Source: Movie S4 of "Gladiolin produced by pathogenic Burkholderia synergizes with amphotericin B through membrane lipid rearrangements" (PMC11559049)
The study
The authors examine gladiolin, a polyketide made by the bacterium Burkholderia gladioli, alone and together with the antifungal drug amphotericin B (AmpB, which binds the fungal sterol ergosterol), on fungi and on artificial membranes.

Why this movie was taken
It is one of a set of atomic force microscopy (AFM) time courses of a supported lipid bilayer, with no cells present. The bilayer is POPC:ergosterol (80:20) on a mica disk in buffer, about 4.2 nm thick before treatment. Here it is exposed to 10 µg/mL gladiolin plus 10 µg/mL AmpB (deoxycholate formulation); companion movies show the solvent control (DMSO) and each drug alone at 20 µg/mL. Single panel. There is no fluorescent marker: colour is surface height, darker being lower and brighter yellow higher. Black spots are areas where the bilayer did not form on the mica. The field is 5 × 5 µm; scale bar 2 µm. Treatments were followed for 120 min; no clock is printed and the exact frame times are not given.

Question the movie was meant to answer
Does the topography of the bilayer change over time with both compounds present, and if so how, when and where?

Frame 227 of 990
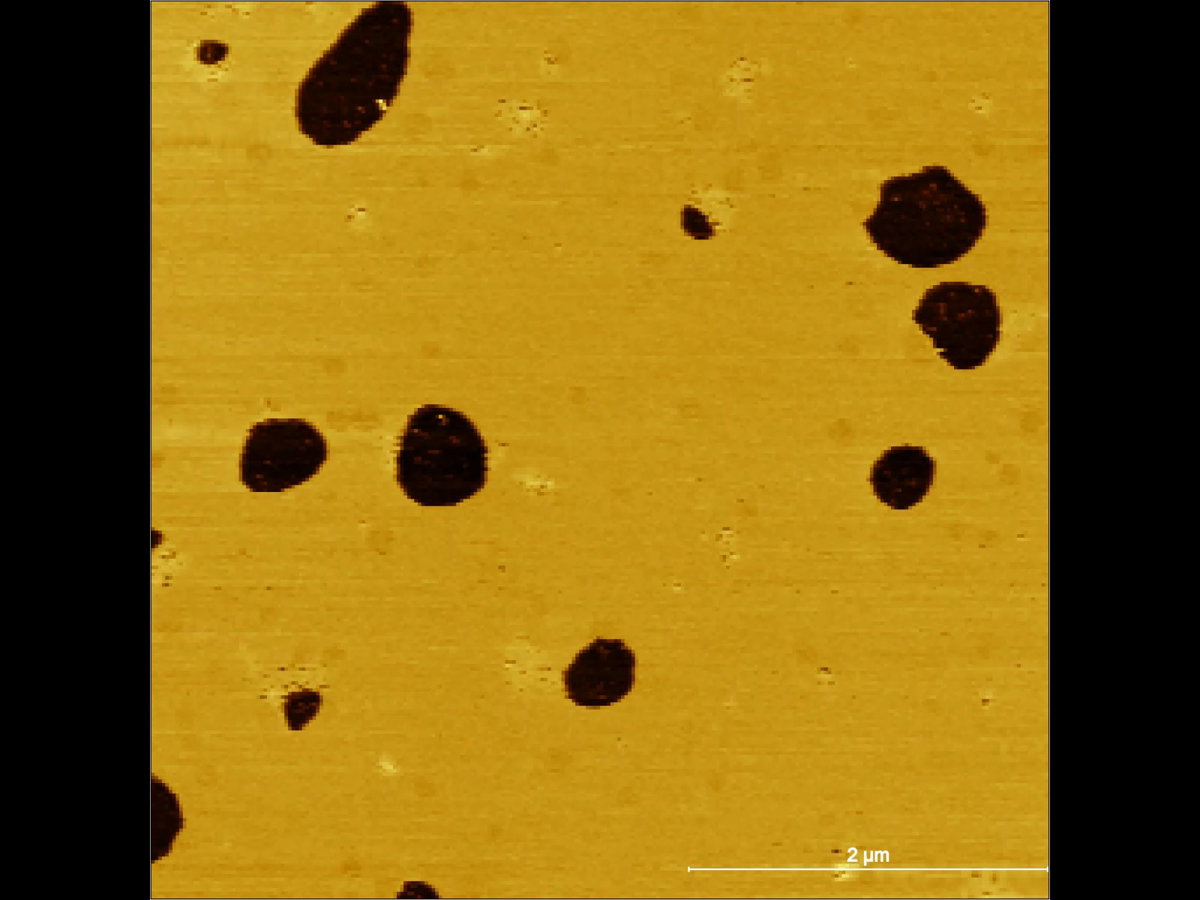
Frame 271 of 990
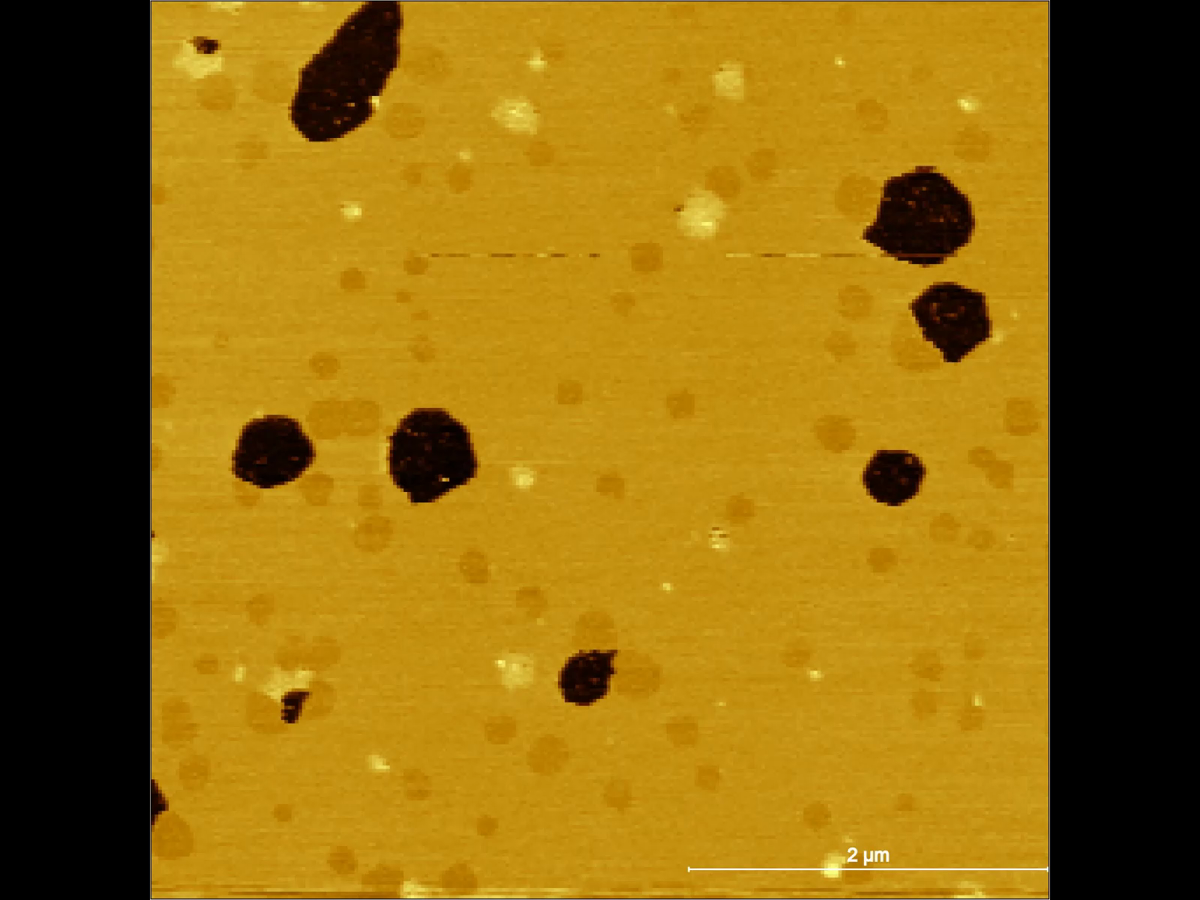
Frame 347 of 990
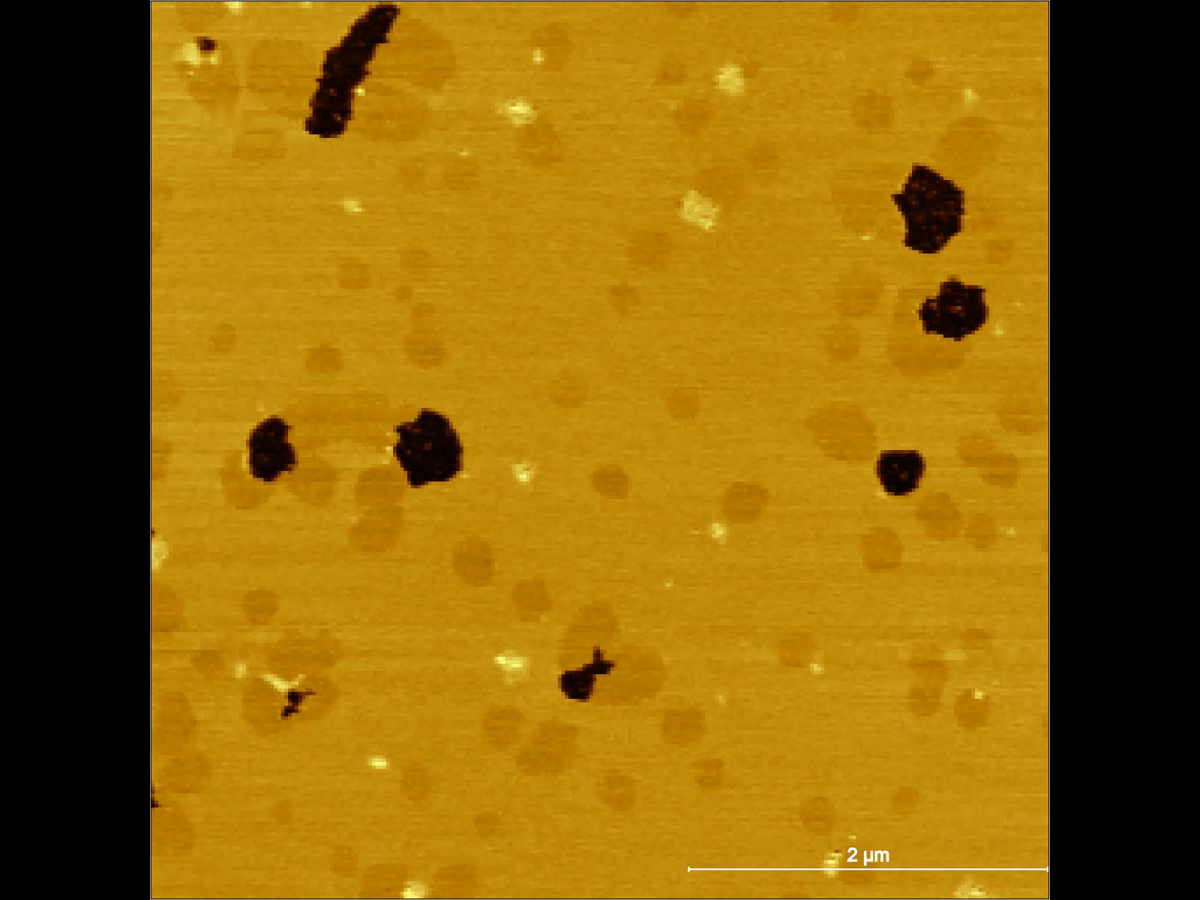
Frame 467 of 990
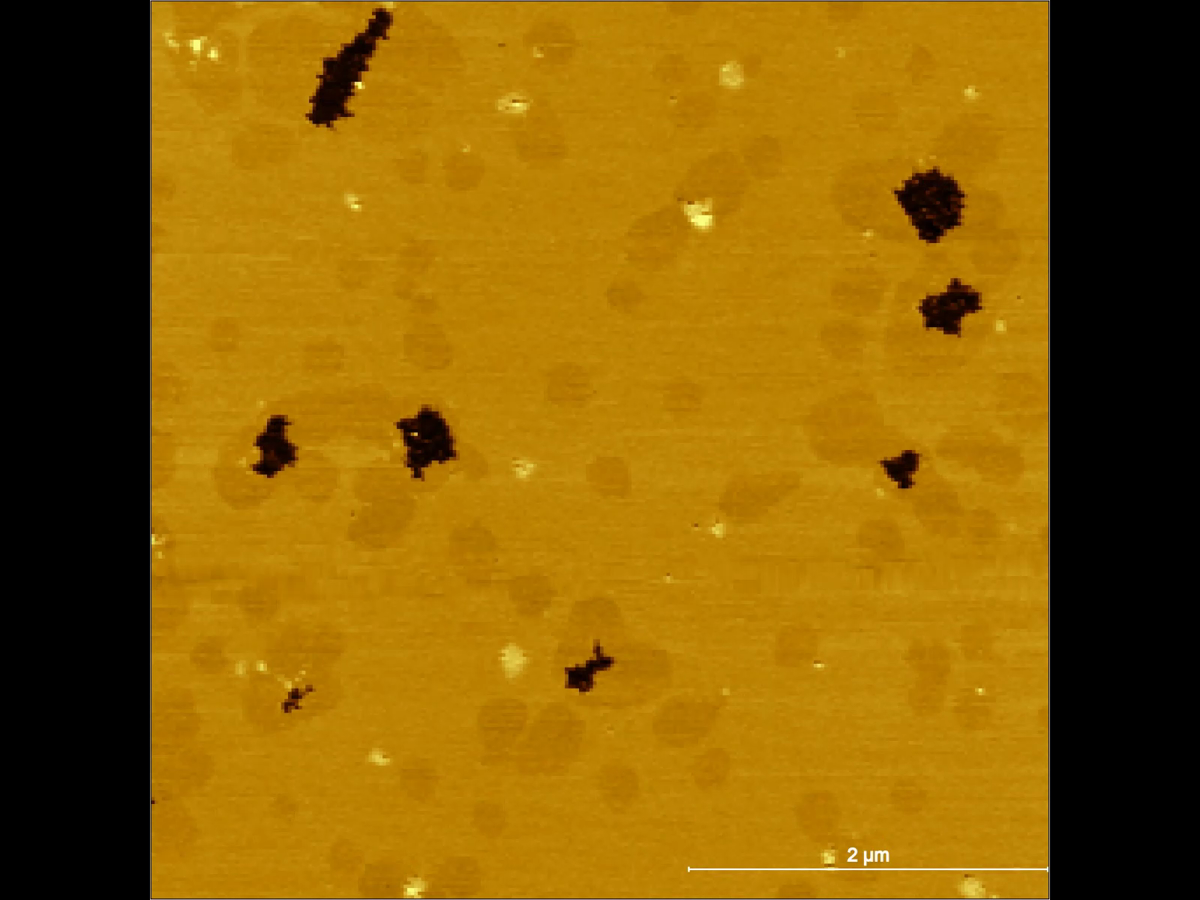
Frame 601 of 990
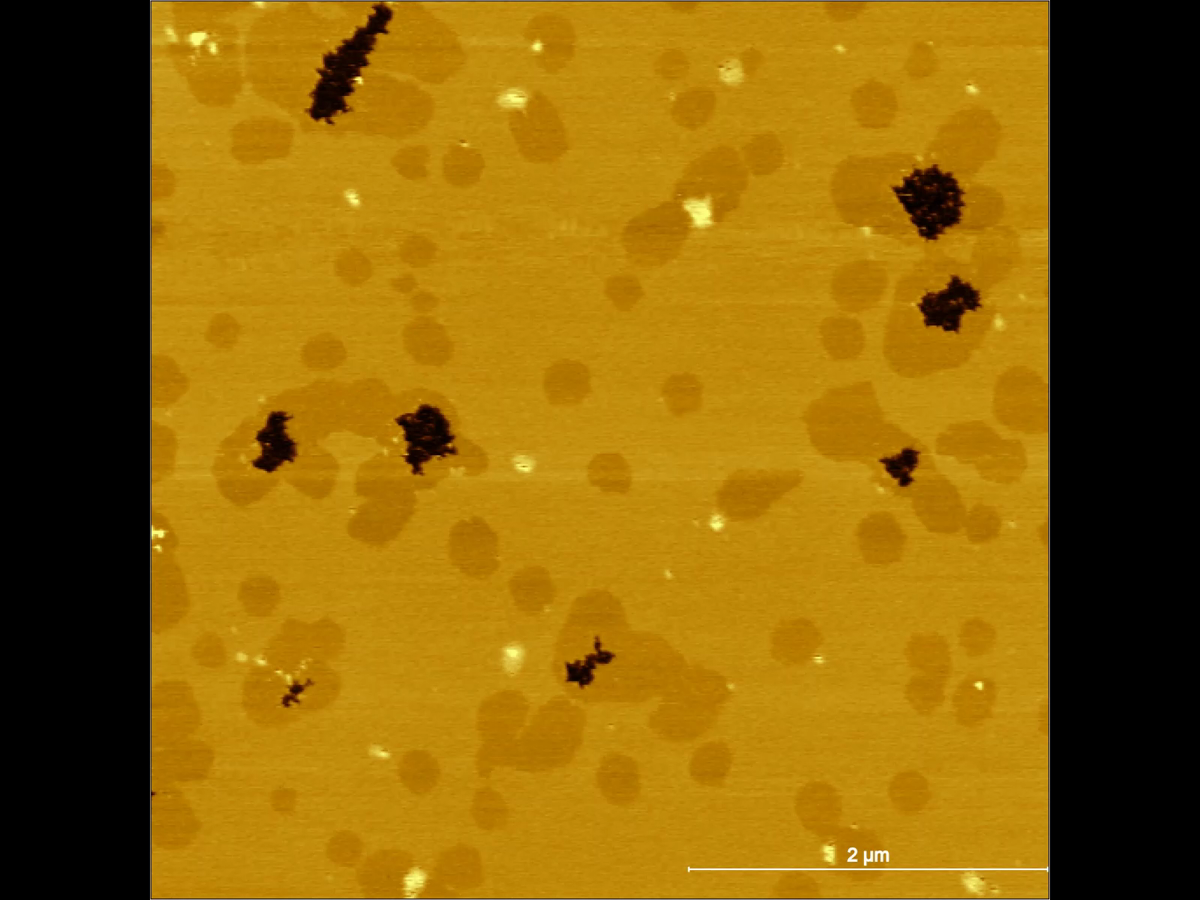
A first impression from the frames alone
A raised closure scar contracts into a compact brighter deposit as neighbouring low domains grow. Seen: the broad round patch at 247-271 becomes smaller and irregular by 330-385 and a compact, brighter deposit by 467-549. Over the same period the two neighbouring low domains enlarge and elongate along a line with the deposit, and one of them reaches the deposit. The notes recorded shrinkage but not this condensation. Inference: the patch may be a metastable store of lipid, drug or sterol that partly feeds the low phase while the rest condenses; dewetting of trapped material or tip compaction could look the same.

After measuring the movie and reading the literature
Raised membrane scars shrink and grow taller
In one film of an artificial fungal-type membrane treated with two antifungal compounds, seven raised scars left where gaps had closed all became smaller on average, five of them clearly smaller and taller, without a measurable early change in their raised volume; the cause is untested and scars in other places did lose material.

Three tests that the mechanism needs could not be run: composition, an unscanned area, and a replicate of the combination. What follows is what one movie shows.

A hole in the upper middle of the POPC:ergosterol bilayer closes after gladiolin and amphotericin B are added, leaving a raised scar. The first reader saw it shrink to a compact bright deposit while two low domains grew beside it. The pixels confirm this. Using one average per AFM image, scaled to the 4.2 nm bilayer, the scar's area fell from 44,000 to 23,000 nm2 between frames 241-287 and 497-571, and its upper height rose from 1.4 to 3.1 nm. Volume did not measurably change: 40,000±13,000 against 43,000±3,900 nm3. The early scatter could hide a moderate loss.

Condensation fits this scar. Feeding the low phase does not: no loss was measured, and low domains are deficits of height.

Of seven tracked scars, mean area fell in seven, significantly in five; height rose significantly in six; none had a significant volume trend to 571. Contact with low domains is not required: of three scars away from them, D shrank to 0.57 and F to 0.74 significantly, while E did not. Contact may still matter, because the focus scar and scar B touch domains and contracted strongly, but they are also large.

Several measurements go against a general rule. Among all 19 raised patches that stayed in view, area fell in 18 but volume stayed within 20% in only nine; eight lost more and two gained more. A scar beside a still-open hole lost about three quarters of its volume as low domains overran it, leaving bright threads. Volumes creep up late in all seven tracked scars, and E regrows. Fig S4A shows broad porous raised strips at 190 min.

In AmpB alone, scars also form where holes close, but that view ends on a repeated still, and a zoomed scar shows no obvious shrinkage by eye. No scars appeared in sampled frames of the other four movies.

Tip compaction remains a live rival, since the scars are visibly tip-sensitive; Fig 5B-C shows compact deposits in an apparently different field. The paper shows this field in Fig 5A and reports thickened porous areas, but I found no contraction described or plotted. The nearest work describes static 3 nm AmpB/ergosterol pillars in monolayers. What is left as new is following individual scars through time: a modest new case of a known kind.

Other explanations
1. Tip compaction, sweeping or a changing tip or force, about 20%. For: dark specks and streaks show tip-sensitive material; large early scatter; several scars change together. Against: area settles to a plateau; similar compact deposits in Fig 5B-C in what looks like another field. My tip-sharpness check was inconclusive.
2. Low domains squeeze or confine the scar as the main cause, about 12%. For: 48% of the focus footprint became low domain. Against: D and F contract without contact. May still contribute.
3. New material arrives while the base dissolves, about 10%. Volume creeps up late in 7 of 7; net volume cannot separate exchange from ripening.
4. The scar feeds the low phase (the reader's store), about 5% for this scar. Against: no measured volume loss, and low domains are height deficits: the area gained (about 119,000 nm2 x 0.55 nm = 65,000 nm3) exceeds the scar's volume. For, elsewhere: one hole-side scar (about 125,692) fell from 30,000 to 7,500 nm3 as low domains overran it, leaving bright threads; spreading into the hole or tip removal fit equally.
5. Display scaling or threshold, about 3%. Area falls at 0.4 and 0.6 nm thresholds and each image is scaled separately; colour-map nonlinearity could still distort height and volume.

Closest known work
Nearest: PMC11089563 (opened, passages): AmpB with DOPC-ergosterol gives pillars 20-50 nm wide and about 3 nm high, proposed to separate from AmpB/ergosterol-rich clusters and likened to sterol sponges. Same: end height and idea. Differs: transferred monolayers, static images, smaller objects. Left as new: following individual closed-hole scars in a bilayer as they contract and heighten.
PMC11559049 (source, opened): same porous raised areas and pits; no contraction kinetics found.
PMC5589915 (opened, passages): amphidinol 3 makes a thicker wrinkled phase with about 10 nm pores in sterol bilayers; no scar contraction in passages read.
PMC7762259 (opened, passages): AmpB extracts ergosterol from POPC bilayers with thinning, and sees no AmpB layer on POPC, which speaks against assuming a sponge layer here.
PMC12735085 (opened, passages): Pep-1 gives about 1 nm rims at bilayer holes, then particles at higher dose, read as two-dimensional complexes becoming three-dimensional aggregates. Same progression; different agent, driven by dose.

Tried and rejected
First registration was biased by the fixed scale bar and left drift of up to about 20 px; footprint-fate numbers in a check were discarded and redone in a check (a check failed on a function argument). Hole-edge width as a tip-sharpness control was inconclusive because hole outlines became ragged. AmpB-alone scar areas in frames 501-581 are one still repeated (2652-2660 px), so stability there is not evidence; 591 is the transition to a title card. Two patches in the top rows left the field by drift and were ignored. Images 437 and 451 were excluded from final trends because of scan faults or streaking. Four control movies were viewed only as sampled frames; only AmpB alone was measured. Wider conservation of volume was rejected: it held within 20% in only 9 of 19 patches.

